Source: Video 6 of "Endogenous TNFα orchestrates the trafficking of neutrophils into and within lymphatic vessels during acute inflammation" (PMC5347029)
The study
The authors use intravital confocal microscopy of the cremaster muscle in living, anaesthetised mice to study how neutrophils interact with lymphatic vessels during acute inflammation, and which molecules are involved.

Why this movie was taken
It is the isotype control (IgG2b, κ antibody, injected locally 4.5 h after the stimulus) for companion movies with blocking antibodies against ICAM-1 or MAC-1. A LysM-GFP mouse was stimulated with complete Freund's adjuvant plus antigen, and recording began about 6 h later. Green: selected GFP neutrophils, isolated from the other cells as computer-made surfaces. Red: lymphatic endothelium (anti-LYVE-1). Anti-PECAM-1 (blue) was also injected, but no blue is evident in the frames supplied. Coloured lines are software tracks, coloured by time from blue-purple (early) to yellow (late); grey arrows give each track's overall direction. Single 3D view; one stack per minute, for 90 min or 2 h (the paper gives both); no clock printed. Scale bar 40 µm. Lymph flow direction is not labelled.

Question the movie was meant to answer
How do neutrophils inside a lymphatic vessel behave over time under control antibody treatment, in path, direction and contact with the vessel wall?

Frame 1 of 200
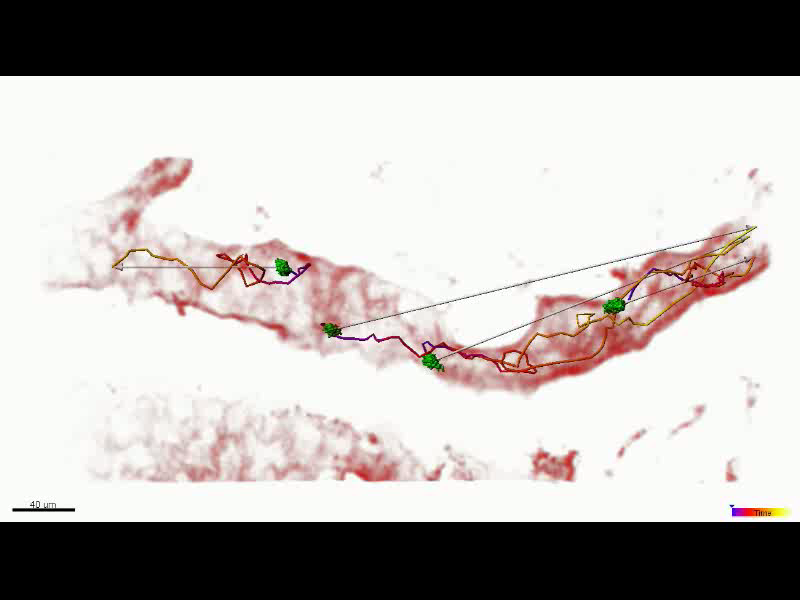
Neutrophils here are using a lymphatic vessel as an exit route from inflamed muscle. LYVE-1 outlines the thin endothelium of an initial lymphatic in the mouse cremaster, roughly 50 µm across with a side branch at one end, and part of what is probably a second lymphatic lies alongside. Such vessels normally drain fluid and immune cells toward lymph nodes. After adjuvant plus antigen, neutrophils leave the blood, cross the tissue, and some enter lymphatics. In other work, leukocytes in initial lymphatics, where flow is slow, often crawl along the endothelium rather than simply drift. The neutrophil integrin MAC-1 can bind endothelial ICAM-1, and the companion movies block each. This isotype control should show behaviour with that adhesion left intact.

About 6 h into the response, four selected LysM-GFP neutrophils, compact and about 10 µm wide, sit apart within the vessel outline; this single projection cannot show whether each touches the wall. The tracks, already drawn in full, foretell winding paths with loops. Three end toward the same end of the vessel, while the fourth heads the other way. The longest net path, nearly 300 µm, would average only a few micrometres per minute if it spans the recording, which fits crawling better than free transport in lymph.

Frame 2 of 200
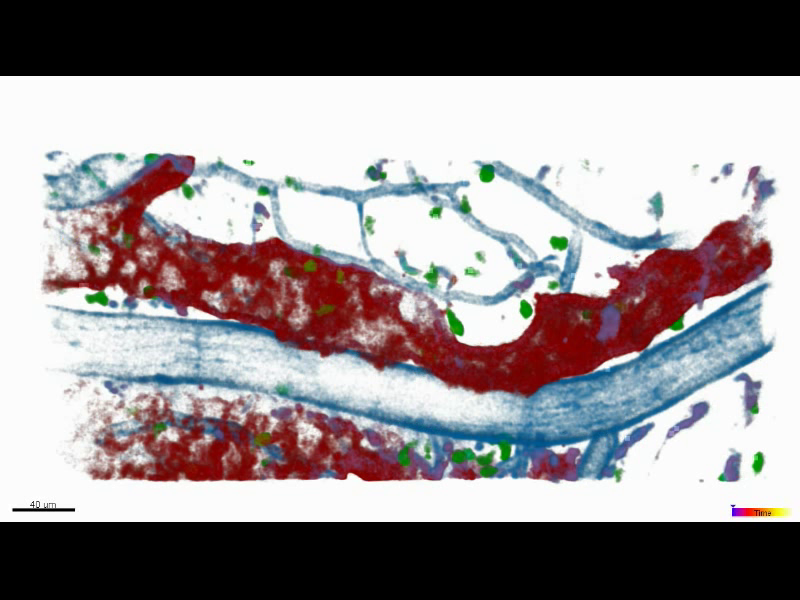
The inflamed muscle contains many more neutrophils than the four selected ones, because the movie now displays all channels unfiltered. This change of rendering means no movement can be read between the two frames. Anti-PECAM-1 signal is now evident and outlines blood endothelium: a capillary network on one side of the lymphatic and a wide blood vessel running between it and its LYVE-1-positive neighbour, which supports that neighbour being a second lymphatic. The wide vessel's fine lengthwise streaks probably mark endothelial cells aligned with flow.

LysM-GFP cells are scattered through the tissue and near capillaries, with few over the wide vessel, so most have probably already left the blood. Others overlap LYVE-1 within the lymphatic outline, consistent with being inside, although cells above or below the vessel would look similar here. Isolated bodies carrying both LYVE-1 and PECAM-1 signal outside the vessels could be tissue macrophages, which express LYVE-1 in other tissues.

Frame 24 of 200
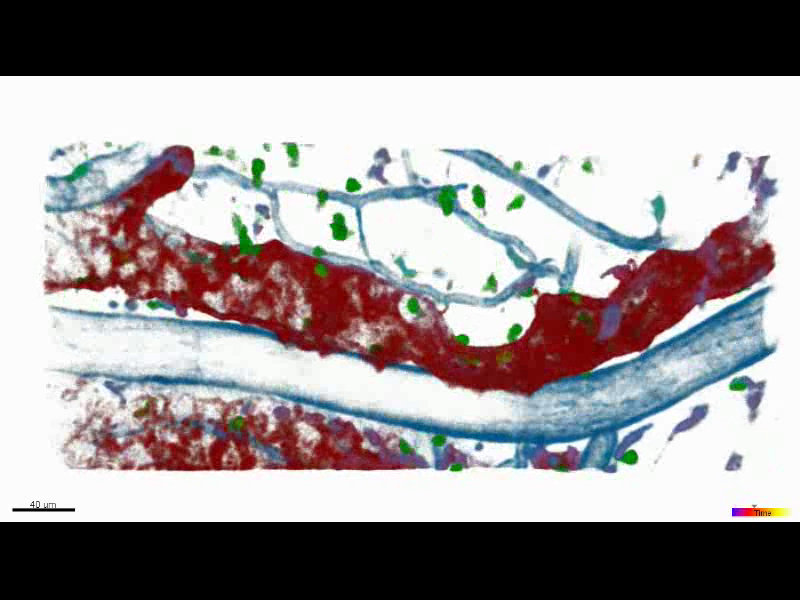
Neutrophils are patrolling the inflamed tissue by active migration, while the structures around them hold still. The time cursor has advanced about two-fifths of the recording, roughly 35 to 45 min. LysM-GFP cells among the capillaries keep changing position and switch between rounded and stretched shapes, whereas the bodies positive for LYVE-1 and PECAM-1 stay put, which fits resident macrophages better than recruited cells.

Two neutrophils, if each is the same cell throughout, linger along the lymphatic's concave margin, though contact with the wall cannot be confirmed. Within the outline, a dim LYVE-1-overlaid cell appears to shift stepwise toward the narrow bend at about 3 µm/min, consistent with crawling if its identity is right. Another sits over a LYVE-1-poor patch, perhaps entering, perhaps merely overlapping.

Brief GFP streaks along the wide blood vessel are probably circulating leukocytes smeared by fast flow, so it remains perfused. Its PECAM-1 wall comes and goes as imaging depth drifts, so neutrophil counts are unreliable.

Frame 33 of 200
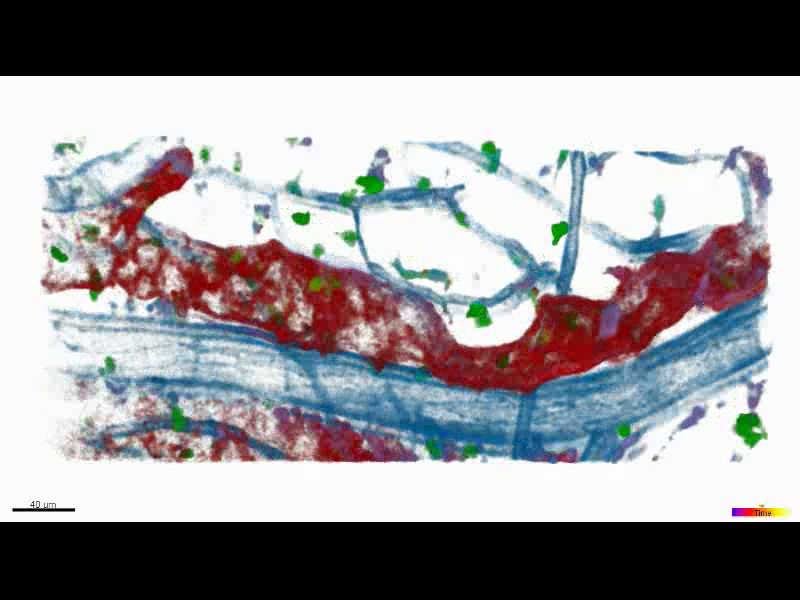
Neutrophils keep exploring the lymphatic surface, and contact does not commit them to entering. Over roughly a further 11–15 min, the cell on the LYVE-1-poor patch shifts to its rim and is then lost, while the patch persists. The patch was therefore not opened just for that cell, and the earlier suggestion of entry gains no support. The two cells at the concave margin move off the wall into adjacent tissue, where a single body remains, either overlapping cells or one survivor.

A better candidate for entry is a stretched neutrophil abutting the capillary-side margin. Soon afterwards a dimmer, LYVE-1-overlaid cell lies just inside the outline and wanders with turns at about 4–5 µm/min, which suits crawling, though it could be beneath the vessel. Another overlaid cell barely moves for most of the interval, probably held by adhesion.

A stationary, elongated GFP-positive cell beside a capillary may be a macrophage, since LysM also marks that lineage.

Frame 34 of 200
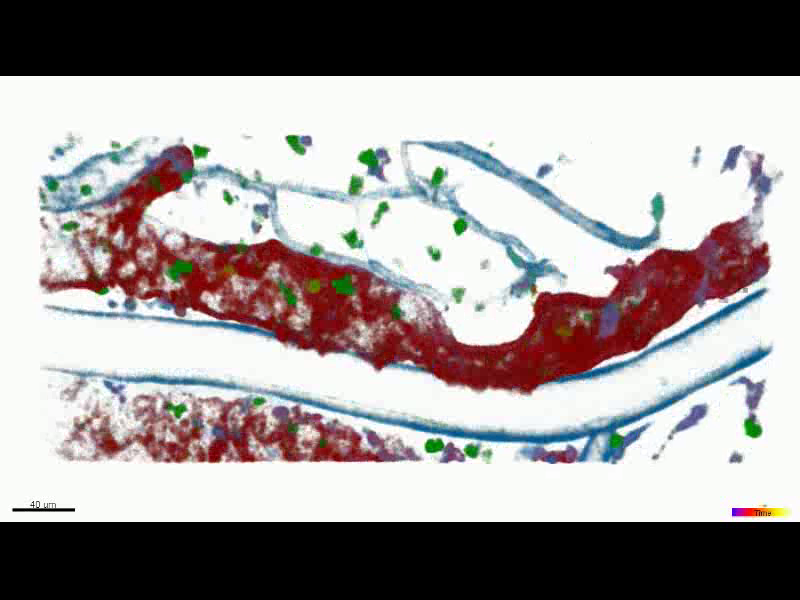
The lymphatic probably holds more neutrophils than earlier frames suggested, but this abrupt change mainly reflects a different depth range being shown, not a surge of entry. The scan just before was blurred, with dimmer LYVE-1 and doubled vessel edges, as when tissue shifts or is refocused. Now the wide blood vessel loses its streaked face and appears as two thin PECAM-1-positive walls, while some capillaries vanish and others emerge. Many neutrophils change place at once. Some 2–5 min have passed, long enough for crawling at several micrometres per minute to contribute as well, so cells cannot be matched freely.

Several bright LysM-GFP cells now lie within the lymphatic outline, at least two of them less veiled by LYVE-1. If this slab cuts through the vessel, they could be luminal, though they could also lie on its outer surface. One LYVE-1-overlaid cell holds almost the same position, which fits continued adhesion. The opened blood vessel shows almost no GFP cells along its walls, so little neutrophil adhesion is evident at this depth. The elongated GFP-positive cell beside the capillary is no longer visible, so its suggested macrophage identity remains untested.

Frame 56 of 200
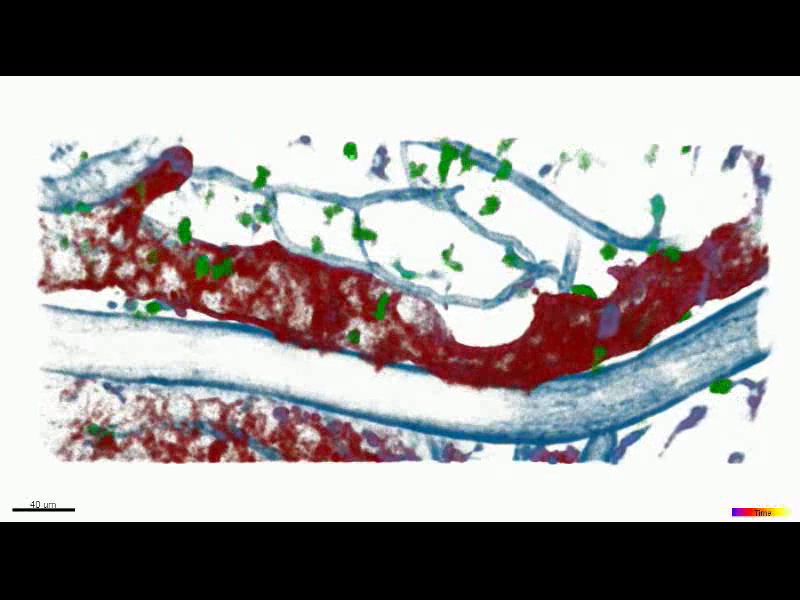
Neutrophils keep surveying the capillary-side tissue and lymphatic without being swept along together. More LysM-GFP cells appear among the capillaries, stretching and regrouping. Fresh recruitment is possible, but the wide vessel's face and missing capillaries also return gradually, so drifting depth probably explains part of the rise. From one image to the next, tissue cells now overlap their previous outlines only about half as much as before the depth change, as if they were migrating faster, although a different depth or a longer gap between scans could also do this.

The LYVE-1-poor patch keeps its place while neutrophils come and go: elongated cells lie at its edge, a large lobed cell nearly fills it, then it is empty, with a stretched cell just beside it within the outline. Repeated visits suggest a thin or open part of the wall, though low LYVE-1 does not prove a gap and crossing is not shown. Other cells within the outline shift without a common direction, which fits crawling better than passive drift. The cell that seemed firmly held stays briefly, then can no longer be identified.

An elongated GFP-positive body reappears beside the capillary and stays put. If it is the earlier one, a resident macrophage gains support.

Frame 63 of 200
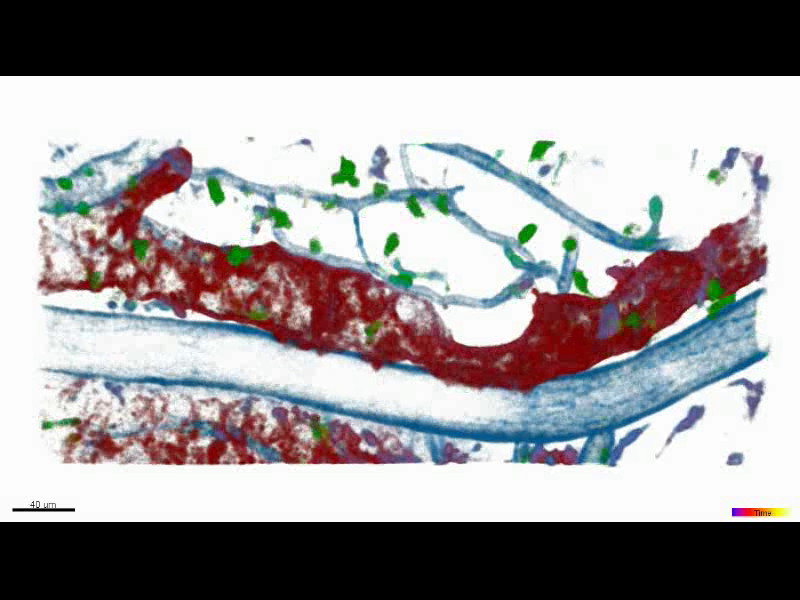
Neutrophils keep engaging the lymphatic wall at several places, and one now behaves like a candidate for entry. A bright rounded cell within the outline, over a pale area nearer the blood-vessel side and some 40 µm from the still-empty LYVE-1-poor patch, shifts only about 10–15 µm, then becomes smaller, dimmer and LYVE-1-overlaid. If it is one cell, it may have slipped beneath the nearer LYVE-1 layer into the lumen, though it might have moved under the vessel. The wide vessel's PECAM-1 face is still returning, so drifting depth could also account for the dimming.

The stretched cell beside the patch does the reverse, creeping to the capillary-side margin and then disappearing from the outline as a GFP cell appears by the adjacent capillary. It may have crawled off the outer surface, another sign that contact is reversible; exit from the lumen is possible but unproven.

Neutrophils among the capillaries stay about as motile as before, and some press against the elongated GFP-positive body. That body stays put, adding support for a resident macrophage.

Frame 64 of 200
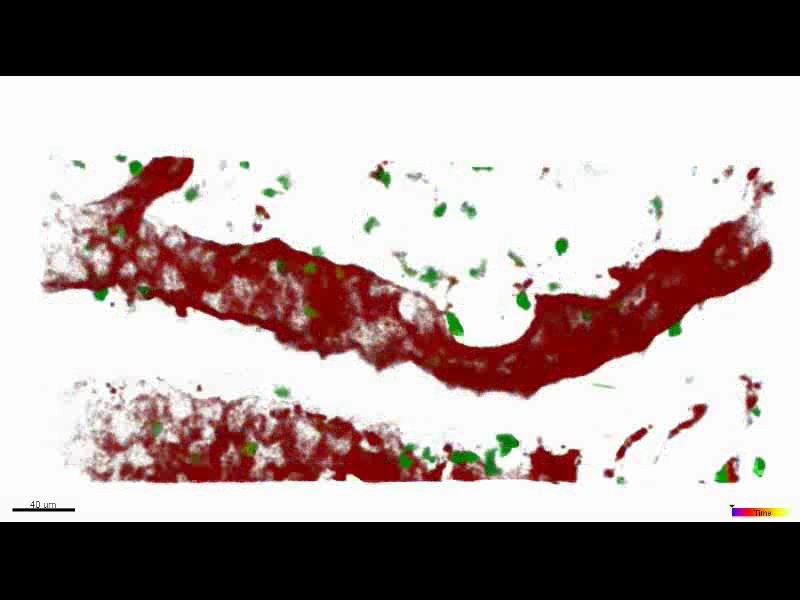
The tissue has not moved forward in time here. The time cursor is back at the beginning and the recording is being shown again without PECAM-1, so the changed neutrophil positions are not migration, and the blood vessels have only been hidden.

Comparing this start with the end just shown, the lymphatic keeps nearly the same outline and width, with no obvious remodelling while neutrophils came and went. The LYVE-1-poor patch is already present and empty, so it predates the later visits; whether it is a real opening remains unknown.

Two bright LysM-GFP cells lie at or beside the concave margin, matching the early arrangement. Several dim, LYVE-1-overlaid cells lie within the outline, so some neutrophils may already be inside when imaging begins, though others could be beneath the vessel. More neutrophils cluster at the neighbouring lymphatic. Small separate bodies outside the vessels keep their LYVE-1 signal without PECAM-1 displayed, consistent with resident macrophages.

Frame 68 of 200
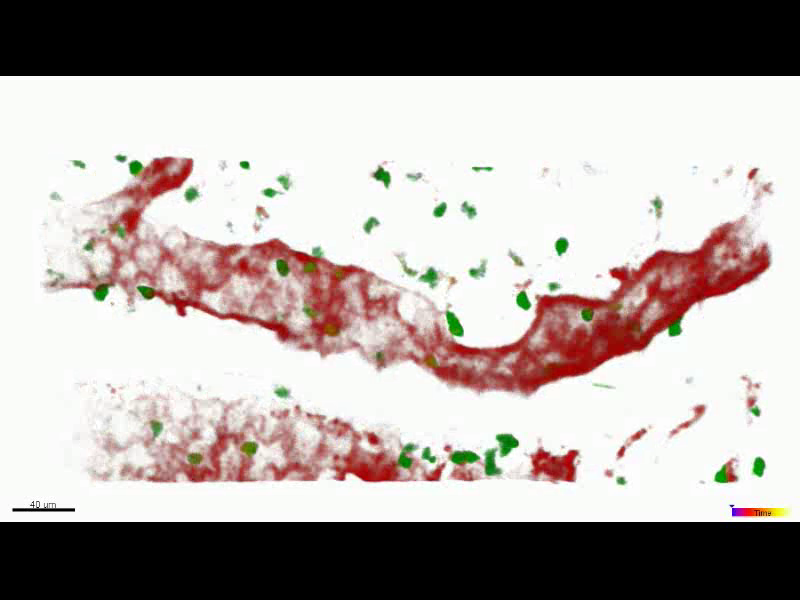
Neutrophils are already associated with the lymphatic at the start of imaging, and more of them lie deeper than its nearer wall than could be seen before. No time passes here: LYVE-1 is simply rendered more transparent, and every matched cell keeps its place. As the endothelial veil thins, previously hidden or faint LysM-GFP cells become distinct within the outline, near the far margin, toward the narrow bend and in the limb beyond it, with others in the neighbouring lymphatic. Because LYVE-1 had masked them, these cells are unlikely to be on the nearer outer surface. They are probably in the lumen or within the wall, although a position beneath the vessel is not excluded.

The endothelium also shows many pale areas between stronger LYVE-1 signal, so the LYVE-1-poor patch looks less exceptional, and the case for it being a special entry site weakens. Uneven LYVE-1 abundance could explain it without an opening.

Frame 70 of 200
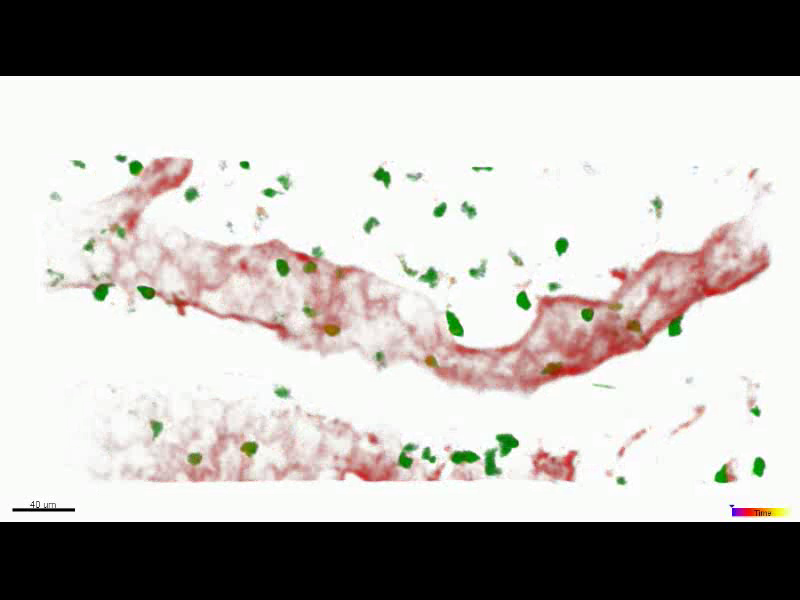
No biological time passes here. LYVE-1 is simply faded further, and every LysM-GFP cell keeps its place, so the paler endothelium is not loss of LYVE-1 or vessel damage.

The fading does show that the lymphatic limb beyond the narrow bend also holds neutrophils at or below its nearer wall. Two that were almost masked, one near the far margin and one deeper along the limb, are now distinct but still LYVE-1-overlaid. About a dozen such cells lie singly along the vessel, so neutrophils are spread through it rather than clustered at one place. They include a cell in the wide part that now looks bright and uncovered but was heavily veiled when LYVE-1 was opaque, so it too lies at or below the nearer wall. By contrast, the cells beside the concave margin look nearly the same at every transparency, as expected of neutrophils outside the vessel.

LYVE-1 remains strongest along the margins, as expected of a thin-walled tube whose sides are seen edge-on. The faint mesh between them may reflect endothelial cell outlines or uneven LYVE-1.

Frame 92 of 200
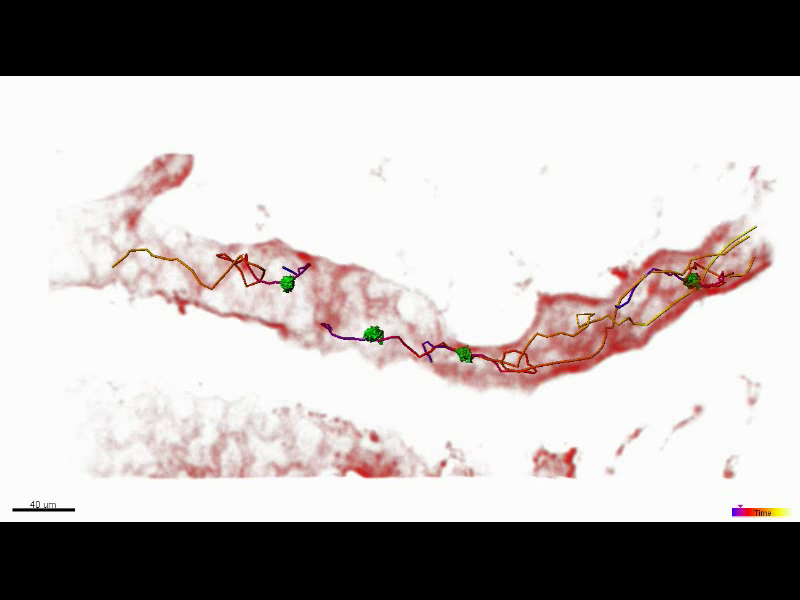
Neutrophils in the same lymphatic move independently, which fits active crawling on its inner wall better than drifting in shared lymph flow. The other LysM-GFP cells have been hidden, not lost, leaving four selected cells. As time runs again, roughly 13–17 min, the cell in the limb beyond the bend hesitates, then travels about 50 µm away from the bend at some 3–4 µm/min. The cell nearest the bend backtracks briefly before heading into it, and the one behind lingers, then follows about 30 µm. The fourth moves roughly 15 µm toward the capillary-side margin, then turns back.

Pauses and reversals would suit adhesions that form and release, probably including MAC-1 binding ICAM-1, although only the blocking movies can test that. In other work, lymph in initial capillaries has been estimated at up to 200–300 µm/min, far faster than these cells, and dendritic cells crawl there in semi-random paths largely regardless of flow [PMC6426755]. Weak or variable flow could still bias direction, and this view does not show wall contact.

All four cells were veiled by opaque LYVE-1 at the start, so they lie at or below the nearer wall, consistent with being in the lumen.

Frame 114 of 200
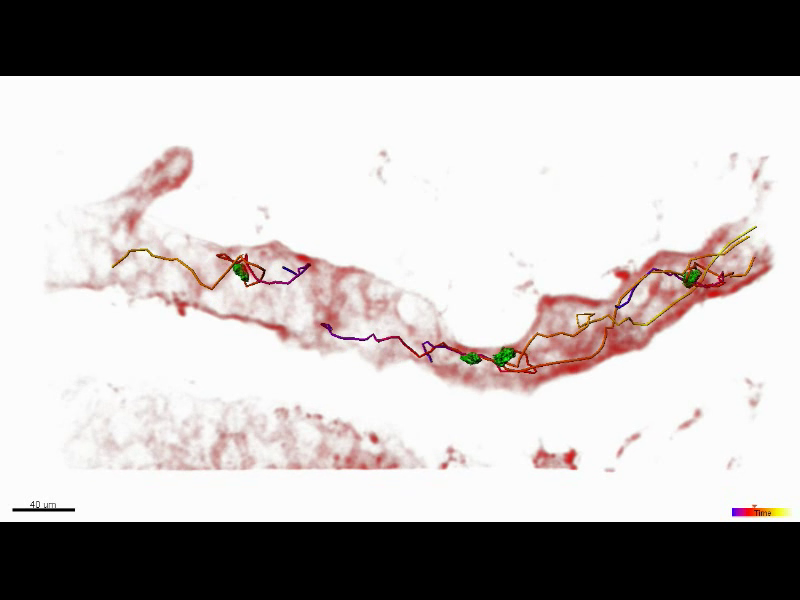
The selected neutrophils are searching the lymphatic rather than being carried along it: over roughly 21–28 min, three of the four loop back on themselves. The cell in the wide part travels about 45–50 µm away from the bend along the capillary-side margin, then retreats about 20 µm. The leading cell enters the bend, advances about 45 µm along its convex side, then turns back across the vessel. The cell in the far limb makes an excursion of about 20 µm and returns almost to its start. Only the trailing cell keeps heading into the bend, about 65 µm at 2–3 µm/min.

In the narrow bend, the two cells end some 20 µm apart after moving toward each other. A shared lymph stream would hardly drive neighbours in opposite directions, so this strengthens the case for crawling. Elongated shapes also suit active motility. Local adhesion or chemical cues probably govern the turns, although wall contact is still not resolved.

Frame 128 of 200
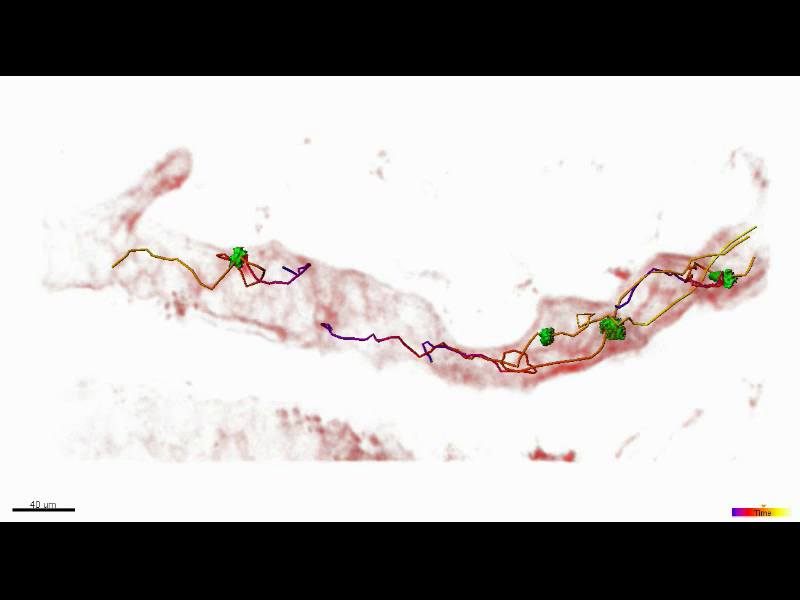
The neutrophils now alternate searching with directed crawling. Over roughly 13–18 min, the leading cell finishes its loop in the bend, crosses to the convex margin and follows it out, then crosses into the next limb. It covers about 85 µm at 4–7 µm/min, mostly after a slow start. The trailing cell inches forward through the bend, then takes a different route nearer the concave margin, advancing about 50 µm overall. The far-limb cell lingers near one margin, then moves off in the same general direction, while the cell in the wide part makes an excursion of about 15 µm toward the bend and returns.

Three cells therefore advance the same way, so weak lymph flow or a guidance cue may bias them. Separate routes, pauses and speeds still favour crawling. The leading and far-limb cells are briefly more veiled by LYVE-1, supporting positions below the nearer wall. In the last image only, LYVE-1 dims everywhere and part of the vessel margin appears doubled, as when tissue shifts or is refocused during a scan, so the leading cell's larger outline is probably smearing rather than spreading.

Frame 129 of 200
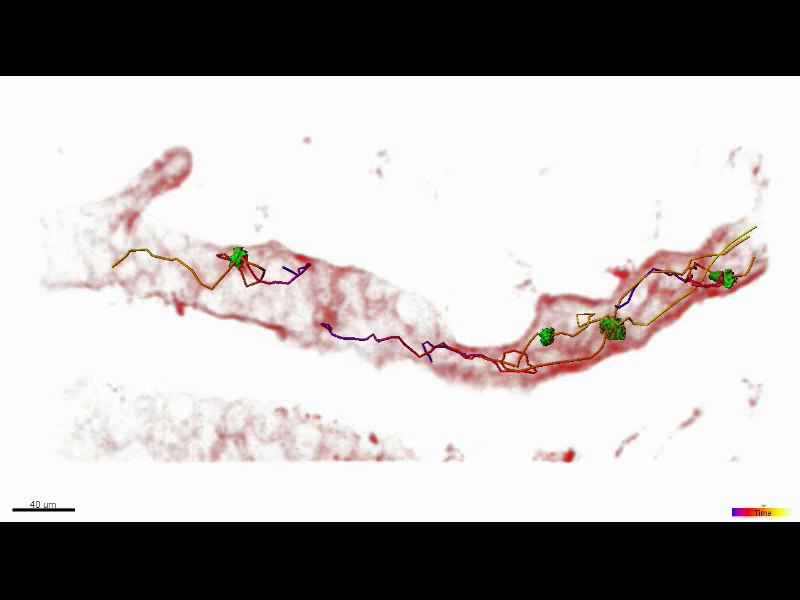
The lymphatic and its neutrophils did not change biologically here. All four selected cells keep the same place and outline, and the time cursor barely moves, so at most about a minute has passed. Only the LYVE-1 signal recovers: the faint duplicate edge beside the vessel disappears, the margins become crisp and single again and the uneven pattern of the wall returns, without any change in the vessel's course or width. A dim, double-edged image that clears at once fits tissue shifting or being refocused during one scan, so the earlier dimming was not loss of LYVE-1 or endothelial damage.

A pale oval area of wall, about 25 µm across, is distinct again at the shoulder near the concave margin and may be the LYVE-1-poor patch. None of the four tracks crosses it, so these cells give no evidence that it serves as an entry or exit site. The leading cell's larger outline persists, but its surface is unchanged from the disturbed image and cannot confirm spreading.

